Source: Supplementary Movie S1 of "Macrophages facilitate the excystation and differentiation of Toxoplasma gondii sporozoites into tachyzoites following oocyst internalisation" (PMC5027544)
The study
The authors put oocysts of the parasite Toxoplasma gondii (Me49 strain) together with mouse macrophage-like RAW 264.7 cells in culture and examine, by live and fixed imaging, how the two interact. Oocysts are ovoid, about 11 × 13 µm, with a robust wall; sporulated ones contain two sporocysts (about 6 × 8 µm each).

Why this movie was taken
It is part of the basic live description of first encounters between untreated macrophages and native (not bleach-treated) oocysts, mixed at about 1:1 at 37 °C in a glass-bottom dish. It is a single greyscale panel of transmitted light (called phase contrast in the text), 20x objective, with no fluorescent marker. Objects are not labelled in the frames. The printed clock gives minutes after oocysts were added; the movie starts at 16 min, when most oocysts had settled into the focal plane of the macrophages, and ends at 68 min, one frame every 2 min. Scale bar 10 µm.

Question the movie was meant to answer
How do a macrophage and nearby oocysts behave relative to each other over about an hour, in position, shape and contact?

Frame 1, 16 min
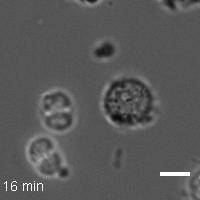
This is a meeting between a phagocyte and a target almost its own size. The large granular cell is a RAW 264.7 macrophage about 16 µm across, and the two ovoid bodies beside it are sporulated oocysts, each showing two sporocysts pressed together inside one wall. Within each sporocyst, sporozoites normally lie dormant, protected by the sporocyst and oocyst walls, until they excyst in a host gut. The oocyst itself has no means of locomotion, so any approach should come from the macrophage, apart from passive drift.

Macrophages normally crawl by actin-driven protrusion, bind particles through surface receptors and wrap membrane around them. An 11 × 13 µm rigid object demands a great deal of membrane and cytoskeletal work. The experiment asks whether the cell moves toward, touches, deforms around or engulfs such a target.

At 16 min they have not met: roughly 10 µm of clear medium separates the macrophage from the nearer oocyst. The macrophage is nearly round and has no broad lamella facing the oocysts, which suggests it is still weakly spread. Its margin is denser and uneven on the side away from the nearer oocyst's upper end, with a slight irregular bulge that may be ruffling. One frame cannot establish polarity or direction of travel. Both oocysts appear intact.

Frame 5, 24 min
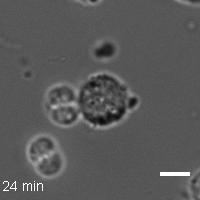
The macrophage has found the nearer oocyst and made contact, apparently by probing, then crawling and pulling. It first moves about 5 µm to one side and slightly away, so that its centre lies about 27 µm from the oocyst's at 20 min instead of 24 µm. Thin filopodia-like projections meanwhile sprout from several sides of its margin, including the flank facing the oocyst, and one seems to reach a dense particle. By 22 min the cell has reversed, with fine projections now concentrated on the oocyst-facing side, and it covers roughly 11 µm in four minutes.

Between 22 and 24 min the oocyst itself shifts about 2.5-3 µm toward the macrophage, and its sporocysts look different, as if it tilted. The second oocyst stays put, which argues against bulk flow. Probably filopodia attached and retracted by actin-myosin pulling, though no tether is caught, so a local nudge remains possible; approach need not be the macrophage's movement alone, as I implied earlier.

At 24 min the two abut along a short front. The macrophage is rounded again, with no visible cup around the intact oocyst. The reversal hints at sensing, but random search could also produce it.

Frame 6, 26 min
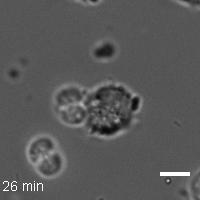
The macrophage now appears to hold the oocyst and tow it. The cell body shifts about 4 µm, partly away from the oocyst, and the oocyst follows by about 3 µm without losing contact. A push from the macrophage would have driven it the other way, and the second oocyst stays still, so adhesion plus traction is the better reading. This strengthens the earlier pulling idea over a nudge. The two sporocysts keep nearly the same arrangement, so the oocyst is dragged with little rolling.

At the contact, the macrophage loses its smooth, dense rim and becomes irregular, flattening against the oocyst wall, with small projections at its lower corner and possibly one at the upper. Local actin remodelling, widening the adhesion, probably underlies this, but no cup encloses the intact oocyst. On the opposite side, the macrophage margin closes on a small dense particle, suggesting that its adhesion is not specific to oocysts.

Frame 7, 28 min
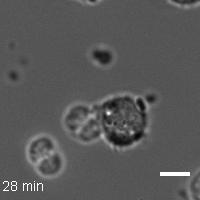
The macrophage keeps towing its oocyst, and the bond holds under a larger load. The cell body moves about 6 µm in two minutes and the oocyst follows by about 7 µm, while the second oocyst stays still. Two successive steps together make firm adhesion plus traction more convincing than a chance nudge. This time the oocyst also turns by about 30°, judging from the seam between its sporocysts, more than the pair swings as a whole. The grip therefore probably sits off-centre, so pulling rotates the rigid shell.

A thin grey extension from the macrophage now bridges to one corner of the oocyst, a likely attachment site and perhaps an actin-rich pseudopod. The cell body behind it has become rounder again with a sharp, dense rim, so the irregular flattening at 26 min did not progress to a cup.

On the far side, the small dense particle now lies within the cell outline, bordered by a clear rim: probably being engulfed, though it could rest on the surface.

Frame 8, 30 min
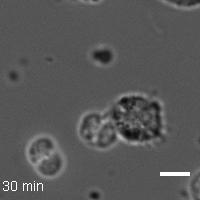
The macrophage is now crawling with a clear front and rear, and the oocyst trails at its rear. Its side away from the oocyst has spread into a broad, squared-off edge with a dense margin and fine projections at the lower corner, probably an actin-driven leading edge. The cell body advances about 4-5 µm and the oocyst follows by about 5 µm, while the second oocyst stays still. This third successive tow explains the pulling better: locomotion probably supplies the traction and adhesion transmits it.

The grey bridge to the oocyst's upper corner persists, supporting it as a lasting attachment. The oocyst turns roughly another 15°, about as much as the pair swings, so it moves largely as a fixed load. No cup surrounds the intact oocyst; the macrophage carries it without visibly engulfing it.

On the far side, a dense spot of about the same size as the small particle sits at the upper corner of the reshaped margin. The particle is probably still carried there, at the surface or just beneath it, but the dense leading edge itself could look similar, so uptake is not shown.

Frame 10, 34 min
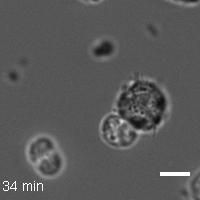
The macrophage now draws its oocyst in closer, turning a tow on a thin bridge into a tight, broad contact. The cell body moves about 4-5 µm while the oocyst moves about 7 µm, mostly by 32 min, and their centres come roughly 2 µm closer. The bridge is no longer distinct; the macrophage margin lies directly along the oocyst wall, with a small knob at the contact's upper corner. Probably the extension shortened by actin-myosin contraction and adhesion spread from it, although partial overlap in depth could also bring the two outlines closer.

The front-rear polarity I described at 30 min was short-lived: the squared edge is lost, a projection forms at another corner by 32 min, and by 34 min the cell is round with fine filopodia-like spikes at several sites. As it turns, the oocyst swings about 30° around it and looks rounder, its sporocysts less separate, suggesting it also tilted. Its free wall remains outside the macrophage, so engulfment is not evident.

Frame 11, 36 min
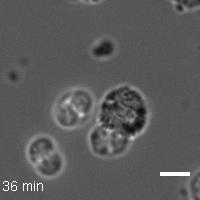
The macrophage reverses course and now pushes its attached oocyst as it moves, while a new oocyst arrives beside them. The cell body travels about 6 µm, partly toward the bound oocyst, which is displaced about 4.5 µm ahead and to the side. Towing cannot explain this step alone; the contact transmits both pulling and pushing. The macrophage's spikes are gone and its margin is smoother, so the probing seen at 34 min was brief.

The contact is broad, and the macrophage's edge now blurs into the top of the oocyst, probably from closer apposition or overlap in depth. The outer wall remains exposed, with no cup.

The third oocyst, absent at 34 min, probably settled or drifted in, since oocysts cannot crawl. It lies about 2–3 µm from the macrophage, not visibly touching. The macrophage moves roughly toward it, but without knowing which came first, sensing cannot be separated from random turning. The original second oocyst remains still.

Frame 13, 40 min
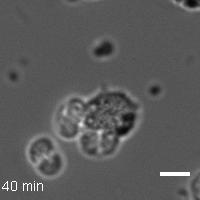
The macrophage now captures a second oocyst while keeping hold of the first. By 38 min the newly arrived oocyst has shifted about 3 µm toward the cell, while the macrophage moved only about 2 µm to meet it, closing the gap. This resembles the first capture: the cell probably pulled it in with a fine extension, but none is resolved and drift remains possible, since this oocyst was perhaps still settling. By 40 min the macrophage advances about 3 µm toward it and displaces it back by a similar distance, with the first oocyst carried along. The push brings the new oocyst to within about 1 µm of the unattached one, which stays still, so being next to the cluster does not by itself move an oocyst.

The macrophage flattens along the first oocyst and fits a wedge of cytoplasm between the two, while its opposite side spreads into a corner. Probably actin remodelling widens both contacts. The new oocyst's inner border is partly obscured, which could be membrane wrapping or overlap in depth, but both oocysts' outer walls remain exposed, with no closed cup.

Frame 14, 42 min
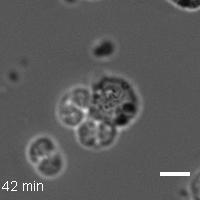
The macrophage now tows both oocysts at once, so the second capture has become a load-bearing attachment. The cell body moves about 4 µm away from the lower oocyst, and both bound oocysts follow by roughly 3–4 µm, while the unattached one stays still. Adhesion plus locomotor traction again fits better than pushing.

The cell has pulled in its spread corner and rounded up, and the wedge of cytoplasm between the oocysts has drawn back. The newer oocyst turns or tilts, so that its two sporocysts and the seam between them show clearly. Its inner border is now exposed against a nearly straight macrophage edge, so the obscured border at 40 min was more likely overlap in depth than lasting membrane wrapping. Neither oocyst is enclosed.

A small free particle, which lay about 7-8 µm beyond that corner at 40 min, is gone. The two dense masses in the nearby cell margin were already there at 40 min, so they give no sign that the macrophage took it up; the particle had only just drifted into the field and probably drifted on.

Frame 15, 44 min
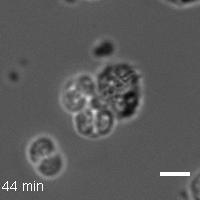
The macrophage keeps towing both oocysts, and its own body is stretched by the load. It advances about 4 µm and the oocysts follow by about 4–5 µm with little turning, while the unattached one stays still. The three therefore move almost as one unit, which suggests that both adhesions are now stable enough to resist rolling.

The cell is no longer round. The main body elongates ahead while a tongue of cytoplasm remains in the cleft between the oocysts, lengthening the wedge that had drawn back by 42 min. This tongue is probably held by adhesion to both walls while the front crawls on, though renewed actin-driven protrusion into the cleft would look similar. Both outer walls remain exposed, so there is still no engulfment.

The dense masses in the cell's margin travel with it and now look merged. Similar material has lined the margin since 16 min, so it is probably a feature of the cell, such as folded membrane or vesicles, as much as captured cargo. The cell's front has closed to about 2 µm from a large dense particle, which has not moved, so nothing shows it being pulled in.

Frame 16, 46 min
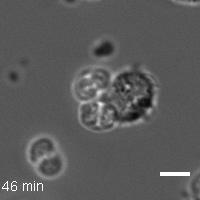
The macrophage changes course, turning the three-body cluster as it tows it. The cell body moves about 5 µm, leaving the large dense particle untouched, which argues against that particle steering it at 44 min. The oocyst with less distinct sporocysts follows by about 5 µm, but the one with the clear seam by only 2–3 µm. That difference does not mean a bond has slipped: both contacts persist, and the cluster swings roughly 15–20° with the oocysts turning by similar amounts. Probably several adhesions, including the tongue still lodged between the oocysts, lock the group against rolling.

The macrophage shortens into a rounder shape, and small projections appear at its free margin. Its flank closes the notch beside the clear-seamed oocyst, obscuring part of that wall. Contraction and adhesion spreading could widen this contact, although overlap in depth would look similar. Both outer walls away from the cell stay exposed, so no closed cup is evident. The dense marginal material separates into two masses inside the cell outline.

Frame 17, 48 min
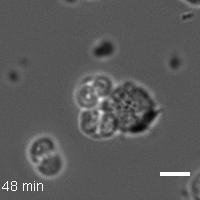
The macrophage hauls the cluster in a new direction, away from the large dense particle, and builds a pointed corner opposite the oocysts. The cell body moves about 4 µm and both oocysts follow by about 2.5 µm with little turning, while the unattached one holds its place. The swing seen at 46 min has therefore given way to nearly pure translation. The macrophage shifts slightly within the grip and now sits more evenly between its two loads. The tongue in the cleft persists with a denser tip, so it is probably anchored there, and both outer walls remain exposed.

The corner ends in a fine spike, probably a new actin-driven protrusion, but it points partly sideways to the travel, so it does not yet mark a clear front. The dense masses now form an almost continuous band beside it, as a thick ruffle or folded edge would.

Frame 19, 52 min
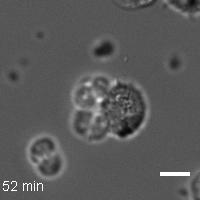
The macrophage stops hauling and draws itself in against its load, so towing gives way to pushing. By 50 min it has withdrawn its spiked corner, leaving a few small projections along that flank. By 52 min its free side has rounded up and come about 3-4 µm toward the oocysts, which shift about 2 µm ahead of it. The unattached oocyst stays still, so this is not bulk flow.

The tongue's tip stays in the cleft while the body closes up behind it, leaving a short, broad wedge. Probably cortical actin-myosin contraction shortened the cell against its anchored contacts. The macrophage now overlaps the near side of both oocysts, and their sporocysts look less distinct, perhaps because the oocysts tilted or lifted slightly. A small projection appears beside the upper contact, but the far walls remain exposed, without a closed cup.

The dense marginal band breaks up, then gathers into a wedge, so it is mobile but still ambiguous between cargo and folded membrane. Two neighbouring macrophages have also moved further into view.

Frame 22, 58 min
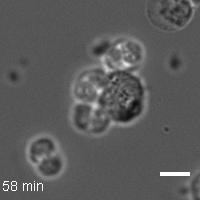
The macrophage shifts its grip while keeping both oocysts, then gains contact with a third. By 54 min its body has slid about 3.5–4 µm along them toward the upper oocyst, while they barely move. This first phase is crawling over the load, so the bonds must remodel or stretch. I overstated how firmly the group was locked at 46 min. Between 56 and 58 min the oocysts catch up by about 1.5–2 µm, probably drawn by cortical contraction; the unattached oocyst stays still.

The newcomer, absent at 56 min, now lies against the macrophage beside the large dense particle, its two sporocysts visible. It probably settled or drifted in. A short spike formed on the cell's far upper flank at 56 min and is gone, but no tether shows capture, and adhesion is untested until they move together.

The macrophage flattens slightly along the newcomer. All three oocysts keep exposed outer walls, without a closed cup. A neighbouring macrophage has entered with a broad, thin margin toward the group.

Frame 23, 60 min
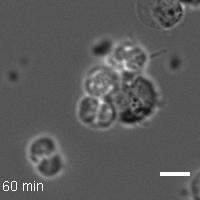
The macrophage now hauls all three oocysts, so its contact with the newcomer probably bears load. The cell body moves about 4 µm away from its original pair; the upper of these follows by about 4 µm, the lower by about 3 µm, and the newcomer by about 2 µm. The large dense particle beside the newcomer and the unattached oocyst stay still, arguing against bulk flow, though the newcomer may still have been settling.

As the body pulls away, a short, broad lobe of cytoplasm remains against the newcomer, separated by a notch from the cell's dense free edge. It was probably held by adhesion or newly pushed out by actin. The newcomer turns by about 25°. The upper oocyst turns or tilts so that its sporocysts overlap, while the lower one's near wall and seam become clear. The overlap there has receded rather than progressed to wrapping, and no cup is closed.

Fine projections return on the macrophage's free flank. A thin rod touching the newcomer's far side is probably drifting debris rather than a filopodium, since similar rods have crossed open medium far from this cell. The neighbouring macrophage comes about 3 µm closer.

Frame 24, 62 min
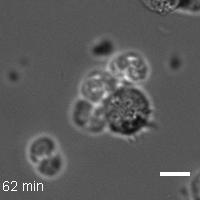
The macrophage now reverses and contracts, dragging the newcomer behind it while shoving its original pair ahead. As the body rounds up, its center shifts about 5 µm. The newcomer follows by about 3 µm, leaving the stationary dense particle behind. Following two different courses in a row makes firm adhesion much more likely than the residual settling I allowed for at 60 min.

The upper and lower oocysts move about 2 and 2.5–3 µm, roughly along the push, and the unattached one stays still. The lobe reaching the newcomer has largely been drawn in, probably by cortical actin-myosin contraction against its attachment. The cell closes over the near side of the lower oocyst, blurring its inner sporocyst, but earlier overlaps reversed, so this is not evidence of wrapping. Outer walls remain exposed.

Several fine spikes project from the free flank, one longer and thicker. They point partly sideways to the travel, so probing fits better than a leading edge. The neighboring macrophage has withdrawn its broad thin margin and backed away by several micrometers, without touching the group.

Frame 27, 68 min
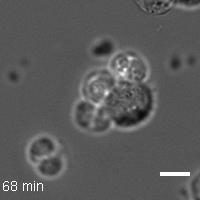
The macrophage stops hauling and settles in among its three oocysts, tightening contact instead of moving the load. Its body creeps about 2.5 µm toward the newcomer while all three bound oocysts end within 1 µm of their starting places, so it again slides along its attachments. Cytoplasm fills most of the gap between the newcomer and the upper oocyst, and the cell's edge flattens along the newcomer, blurring its wall by 68 min. The newcomer turns or tilts in place, setting its two sporocysts side by side, probably under traction at that contact.

Most of the free flank's spikes are gone by 66 min, leaving a smoother margin, so probing has subsided while adhesion persists. The dense material now forms a crescent opposite the oocysts, its identity still unresolved.

After 68 min, the macrophage has gathered and held three oocysts, repeatedly towing, pushing and regripping them, but their exposed outer walls look intact and no complete engulfment is visible. Partial wrapping out of focus remains possible.

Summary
A RAW 264.7 macrophage catches oocysts nearly its own size by adhesion and hauling, probably powered by actin protrusion and actin-myosin contraction, neither of which is reported here. At 16 min it lay about 10 µm from the nearer oocyst. It first moved slightly away, sprouting fine projections, then reversed, and by 24 min the two touched; the oocyst had also shifted toward the cell. From 26 to 30 min the macrophage towed it, with a thin cytoplasmic bridge visible at 28-30 min, then drew it close by 34 min. It pushed the oocyst at 36 min, so the bond carries load both ways. A second oocyst, apparently settling nearby, was in contact by 38 min and towed by 42 min. A third, in contact at 58 min, moved with the cell at 60 and 62 min. Between hauls the macrophage rounded, respread and slid along its loads (54 and 68 min), so its adhesions must stretch or remodel. At 68 min it held all three, their outer walls intact and no closed cup visible.

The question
The movie answers partly. For this macrophage, position and contact are clear: it moves to an oocyst and contacts it (20-24 min), then tows, pushes and accumulates oocysts without visibly losing one (26-68 min). The still, unattached oocyst argues against bulk flow. The macrophage changes shape repeatedly, between rounded, squared (30 min), elongated around a tongue in the cleft (44 min) and flattened along oocysts (68 min). The oocysts stay rigid and only shift, turn or tilt. The centre of the first oocyst comes from about 13 µm (24 min) to about 10 µm (38-40 min) from the macrophage's and is back at about 13 µm by 68 min, so closer apposition was reversible and did not become ingestion. Whether the macrophage senses oocysts at a distance, and whether it partly wraps them out of focus, remain unanswered. One cell and 2-min sampling also limit generality.

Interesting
First, the macrophage holds an oocyst for 44 min (24-68 min) without visible engulfment. Other macrophages in the same study's companion movies take an oocyst inside their outline within about 20 min of contact, and one keeps further oocysts merely attached throughout, so size alone does not prevent uptake. In later work with the same cells, full internalisation took a median of 46 min (12-160 min) and often remained unfinished at 4 h; blocking actin polymerisation left oocysts stuck but unwrapped, while inhibiting myosin II did not reduce uptake (PMC7248298). This hold may therefore be slow or stalled uptake rather than refusal. Confocal imaging of membrane and F-actin with longer recording would tell, and myosin II inhibition would test whether hauling, unlike uptake, needs contraction.

Second, the unattached oocyst is never collected, although at 40 min a bound oocyst is pushed to within about 1 µm of it. The macrophage's own edge stays roughly 10 µm away, so capture probably needs contact with the cell itself. The macrophage ends within about 1 µm of its starting place, while its first oocyst has moved over 10 µm. This fits local random search, but one track cannot exclude attraction to the first oocyst. Tracking many cells with and without oocysts or conditioned medium would help.

Third, dense material lines the macrophage margin in every frame from 16 min, before any particle is seen to touch it, and forms a crescent opposite the oocysts at 68 min. Captured particles therefore cannot explain all of it; folded membrane or existing vesicles are possible. Membrane and lysosome dyes could distinguish them.

